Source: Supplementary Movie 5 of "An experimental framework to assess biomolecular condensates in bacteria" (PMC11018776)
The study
The authors express fluorescent fusion proteins in E. coli and test how to judge the physical nature of the foci they form. Their main protein is McdB, a carboxysome-positioning protein from the cyanobacterium Synechococcus elongatus.

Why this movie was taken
It compares McdB with McdBsol, a mutant whose disordered region carries more negative charge and which was previously reported to be impaired in phase separation. Left: mCherry-McdB. Right: labelled mCherry-McdB FL, taken to be mCherry-McdBsol. Live E. coli were induced beforehand (4 h according to the movie legend, 2 h in the methods) and placed on an agarose pad with ciprofloxacin, a drug used here to perturb the nucleoid. Merged channels: mCherry fusion green, DAPI (DNA, nucleoid) magenta, phase contrast blue. One image every 15 min for 7 h; the printed clock, read as h:min, runs from 00:00 to 07:00. Scale bar 1 µm.

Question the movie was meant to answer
How are the mCherry signal and the DAPI-stained nucleoid arranged relative to each other during drug treatment, and does this differ between the two proteins?

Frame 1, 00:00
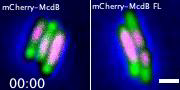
These E. coli cells have no carboxysomes and, as far as is known, none of McdB's cyanobacterial positioning machinery, so where the fusion protein sits should depend mainly on its self-association and on the space the cell leaves it. The main occupant of that space is the nucleoid, a dense DNA mesh that hinders large assemblies and confines even freely diffusing aggregates to the poles (PMC3636022). Ciprofloxacin traps gyrase and topoisomerase IV on cut DNA; in other work this breaks chromosomes, triggers the SOS response and reorganises nucleoids. The experiment therefore asks whether each protein's location follows the nucleoid as it changes.

At the start, both proteins are brightest where DNA is scarce. McdB forms a rounded cap at one pole of each of its three cells, and the presumed McdBsol fills DNA-poor ends, some as more elongated zones. Neither is confined there: mCherry over the nucleoids is roughly half to four-fifths as bright as at the poles, and in the middle McdB cell it barely dips at the DNA. Some of this is blur or protein above and below the DNA, but it fits a dilute phase beside a cap. In earlier work most McdB cells formed foci with a dilute pool, whereas fewer than a tenth did with the charge mutant (PMC10554743), so polar McdBsol here may be soluble protein kept out by DNA. Polar enrichment alone does not distinguish the proteins. One McdBsol cell, or an abutting pair, has two separate DNA masses.

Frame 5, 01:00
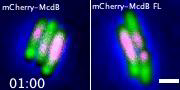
Two things change in this hour: mCherry brightens generally, and some nucleoids draw back from the poles. In the McdB cells the dilute signal rises by about a fifth to a quarter, alike beside the DNA and over it, including over the large nucleoid, whose extent does not change. That is not protein moving into freed space; continued expression, mCherry maturation or changing detection would explain it. The smaller nucleoids dim only slightly, and the brightest McdB stays in compact polar caps, so part of it probably remains self-associated.

The presumed McdBsol brightens too, but here there is also a local response. In the cell or pair with two DNA masses, both masses retreat from the outer poles; the shorter one goes from elongated to nearly round, mostly by 45 min. McdBsol in the length it vacates rises somewhat more than at the neighbouring pole, forming one continuous zone. This favours a pool that is mobile enough to refill space and is limited by the DNA.

Trapped gyrase and broken DNA could drive the retreat. Growing E. coli given ciprofloxacin gather their DNA at midcell within about 20 min (PMC12462666); these slower, uneven changes do not reproduce that course. No cell clearly lengthens or divides, so growth does not explain the new DNA-poor space.

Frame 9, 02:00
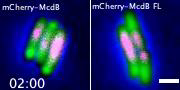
The informative event is a shift in DNA position. In the middle McdB cell, the small DNA mass moves about 0.2 µm from off-centre to near midcell between 01:15 and 01:45, drawing in at the end it leaves while its leading side brightens, so this is movement rather than dimming alone. McdB at the pole it left becomes about 5% brighter and the opposite cap about as much weaker. That is the direction expected if some McdB redistributes with the DNA, but it is close to the frame-to-frame scatter. The caps in the neighbouring cells stay compact and bright, consistent with a more self-associated fraction.

With the presumed McdBsol, the large nucleoid thins slightly at its ends and the longer of the two small DNA masses separates a little more clearly from its neighbour. The protein does not visibly respond: mCherry at the large nucleoid's receding end, away from its bright polar zone, stays level. McdBsol still fills its DNA-poor ends, while the dilute signal over the large nucleoid is no longer rising.

Whether the midcell shift reflects crowding pressure from both ends, drug-driven reorganisation or random movement of a small nucleoid cannot be told here. The cells still do not clearly grow.

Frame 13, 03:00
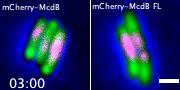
The presumed McdBsol now visibly follows the DNA. In the cell with the large nucleoid, DAPI draws back from the bright polar zone, and McdBsol just inside that zone brightens by roughly a fifth, mostly between 02:15 and 03:00. At the same time the signal over the nucleoid falls by about 14%. Protein lost from the DNA-rich region and gained beside it is what increasing exclusion of a mobile pool would produce. The longer of the two small DNA masses blends with its neighbour's signal by 03:00, but its outer border does not move and similar blending came and went before 00:45, so focus or overlap is likelier than remodelling. The gap between the two masses stays low in McdBsol. It has also been lighter in phase contrast than the cell bodies since the start, which points to two abutting poles or a deep constriction with little cytoplasm.

The McdB cells respond less. DAPI recedes at the ends of the large nucleoid, yet mCherry where it recedes farthest from the cap stays level; it only becomes easier to see beside weaker DAPI. The middle cell's DNA dims and narrows slightly without McdB gaining next to it. The brightest caps stay in place, again suggesting a retained polar fraction.

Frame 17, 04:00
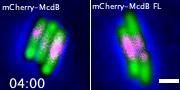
Nucleoid remodelling is slow, and the two proteins keep diverging. The presumed McdBsol continues to leave the large nucleoid, where its signal falls by another tenth while the bright polar zone holds. The large nucleoid also draws back at its other end, but McdBsol does not brighten in that margin. In the neighbouring cell or pair, the longer DNA mass has drifted about 0.1 µm from its outer pole toward the notch since 02:00. Its polar side loses DAPI while its notch side does not, so uniform dye fading cannot be the whole explanation. McdBsol behind it stays high but gains nothing lasting. The notch appears deeper in mCherry at 04:00, then returns by 04:30, and the step in the phase outline has been there from the start, so there is no evidence of new constriction. Existing abutting poles fit better, particularly as ciprofloxacin usually blocks division.

In the McdB cells, the large nucleoid keeps losing DAPI at the end far from the bright cap. McdB there changes by only a few per cent, so weaker DAPI mainly unmasks protein already present. The middle cell's DNA dims further without its centre filling, and the brightest caps stay put.

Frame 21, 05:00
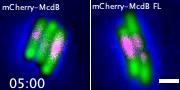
DNA signal keeps receding, and the presumed McdBsol keeps being cleared from the large nucleoid, where mCherry drops by about another tenth. That nucleoid begins a further retreat from the bright polar zone, and the zone's brightest point has crept slightly toward it, but the newest margin has not yet gained protein. The shorter of the two small DNA masses loses about a third of its DAPI, mostly at 04:45, and the gap between the masses loses DAPI too. McdBsol still does not enter the gap. That favours abutting poles with little cytoplasm over hidden DNA keeping protein out.

In the McdB cells, the smallest nucleoid fades by about a fifth; its apparent width fluctuates, so compaction is not clear. The middle cell's DAPI falls to roughly a fifth of its starting signal, but McdB at its centre does not rise and the polar signal persists. Either DNA that has lost its stain still excludes the protein, or much of the McdB is held near the poles by self-association; this view cannot separate them. The large nucleoid's end changes are within flicker, and McdB around it is steady. McdB therefore does not flow into space where DAPI has faded as readily as the simplest exclusion model predicts.

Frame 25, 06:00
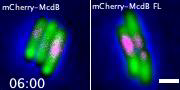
The presumed McdBsol takes over freshly vacated space. The large nucleoid draws back about another 0.1 to 0.2 µm from the bright polar zone, mostly by 05:30, and McdBsol in that margin brightens by roughly 17% at the same time and stays bright. The signal over the nucleoid keeps falling and the outer end of the polar zone dims a little, so protein shifts toward the retreating DNA rather than simply being uncovered. This close timing supports a mobile pool bounded by DNA. The notched gap stays low in protein even as its remaining DAPI falls.

The middle McdB cell changes differently. As its DAPI drops below a tenth of the starting signal, the brightest part of its polar McdB moves inward by about 0.2 µm, starting around 05:45 and evident by 06:00, while the pole itself dims. The cell centre does not fill. A McdB body released from the pole as the DNA barrier weakens would explain this, as would rearrangement within a viscous cap. The smallest nucleoid loses over 40% of its DAPI, yet McdB over it is unchanged and its bright cap stays put. The large nucleoid's core shortens in DAPI without local McdB gain, so dye fading may account for much of that.

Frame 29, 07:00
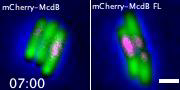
McdB remains unevenly distributed even where DNA signal has almost gone. In the middle cell, DAPI is barely above background, yet the polar McdB body continues inward, to about 0.3 µm from its position at 05:00, and the opposite pole becomes a second rounded bright zone. The centre gains only about 5% and remains dimmer than both. Persistence of two zones favours self-association or slow mixing, although unstained DNA could still lie between them. In the cell with the smallest nucleoid, McdB in the zone between cap and DNA remnant rises by about a tenth, so some protein spreads from the cap or enters from elsewhere, but over the remnant it does not rise. The cap stays brightest; it is at the display ceiling, so a small loss would be hidden. The large nucleoid's core shrinks in DAPI with little McdB change around it.

The presumed McdBsol cells hold their arrangement. The longer small DNA mass blends with its neighbour at 06:30 and separates again by 07:00, as expected from focus or overlap.

Over seven hours, McdBsol signal over its large nucleoid fell by nearly 40% while its polar zone advanced behind the retreating DNA. McdB over its nucleoids changed little after the first hour. That is a real contrast in this movie, but these few cells cannot show whether it reflects the mutation, expression level or nucleoid state.

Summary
In these *E. coli* cells, both proteins are brightest where the nucleoid leaves space, but only the presumed McdBsol clearly follows the DNA as it recedes. At 00:00, McdB forms polar caps above a substantial dilute signal, and McdBsol fills DNA-poor ends. mCherry rises generally during the first hour. In the cell with the large McdBsol nucleoid, the DNA then draws back from the bright polar zone, and McdBsol brightens in the vacated margins by 03:00 and again at 05:30, while its signal over the nucleoid falls by nearly 40% by 07:00. In the McdB cells, DAPI fades strongly, but mCherry over the nucleoids changes little after 01:00 and the two brightest caps stay in place. The middle McdB cell is the exception: its DNA shifts to midcell by 01:45, its DAPI is almost gone by about 06:15, and its polar McdB body moves about 0.3 µm inward by 07:00 without filling the centre. Much of the DAPI loss in the McdB cells could be dye fading. In the McdBsol cells, DNA edges and positions shift unevenly, so real retreat contributes.

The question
The movie answers the arrangement question fairly clearly and shows a difference, without proving its cause. Both proteins are enriched outside DNA but overlap it, least complementarily in the middle McdB cell. McdBsol becomes more excluded from the large nucleoid and advances as the DNA edge retreats. McdB keeps caps or rounded zones and does not generally fill regions that lose DAPI; its late local changes are modest. This fits a fluid, nucleoid-excluded McdBsol pool and a McdB fraction held partly by self-association, in line with far fewer foci for the charge mutant in other work (PMC10554743). With few cells, unmatched nucleoids, display saturation in the caps and DAPI fading, the difference cannot be assigned to the mutation alone.

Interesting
First, no cell clearly lengthens in seven hours, although ciprofloxacin often makes *E. coli* filament (PMC10410211). The movie legend lists 50 mM, which if correct is over a thousandfold above the 10 µg/ml that gathers DNA at midcell within about 20 min in other work (PMC12462666). Growth may have stopped through dose, protein burden, DAPI or light damage. I am confident of the absence, not the cause; a dose series with untreated, unstained and uninduced controls would test it.

Second, McdB stays out of the middle cell's centre after DAPI there has nearly vanished. Either DNA remains unseen or McdB holds itself together. Both seem plausible; an HU-fluorescent fusion, DAPI bleaching controls and photobleaching of the McdB body would separate them.

Third, the gap between the two small McdBsol DNA masses is low in protein and light in phase contrast from the first frame, so two abutting poles, or a deep constriction, are likely. Each DNA mass lies beside that junction, which would leave McdBsol only the outer ends. A membrane dye and photobleaching across the notch would show whether the compartments connect.

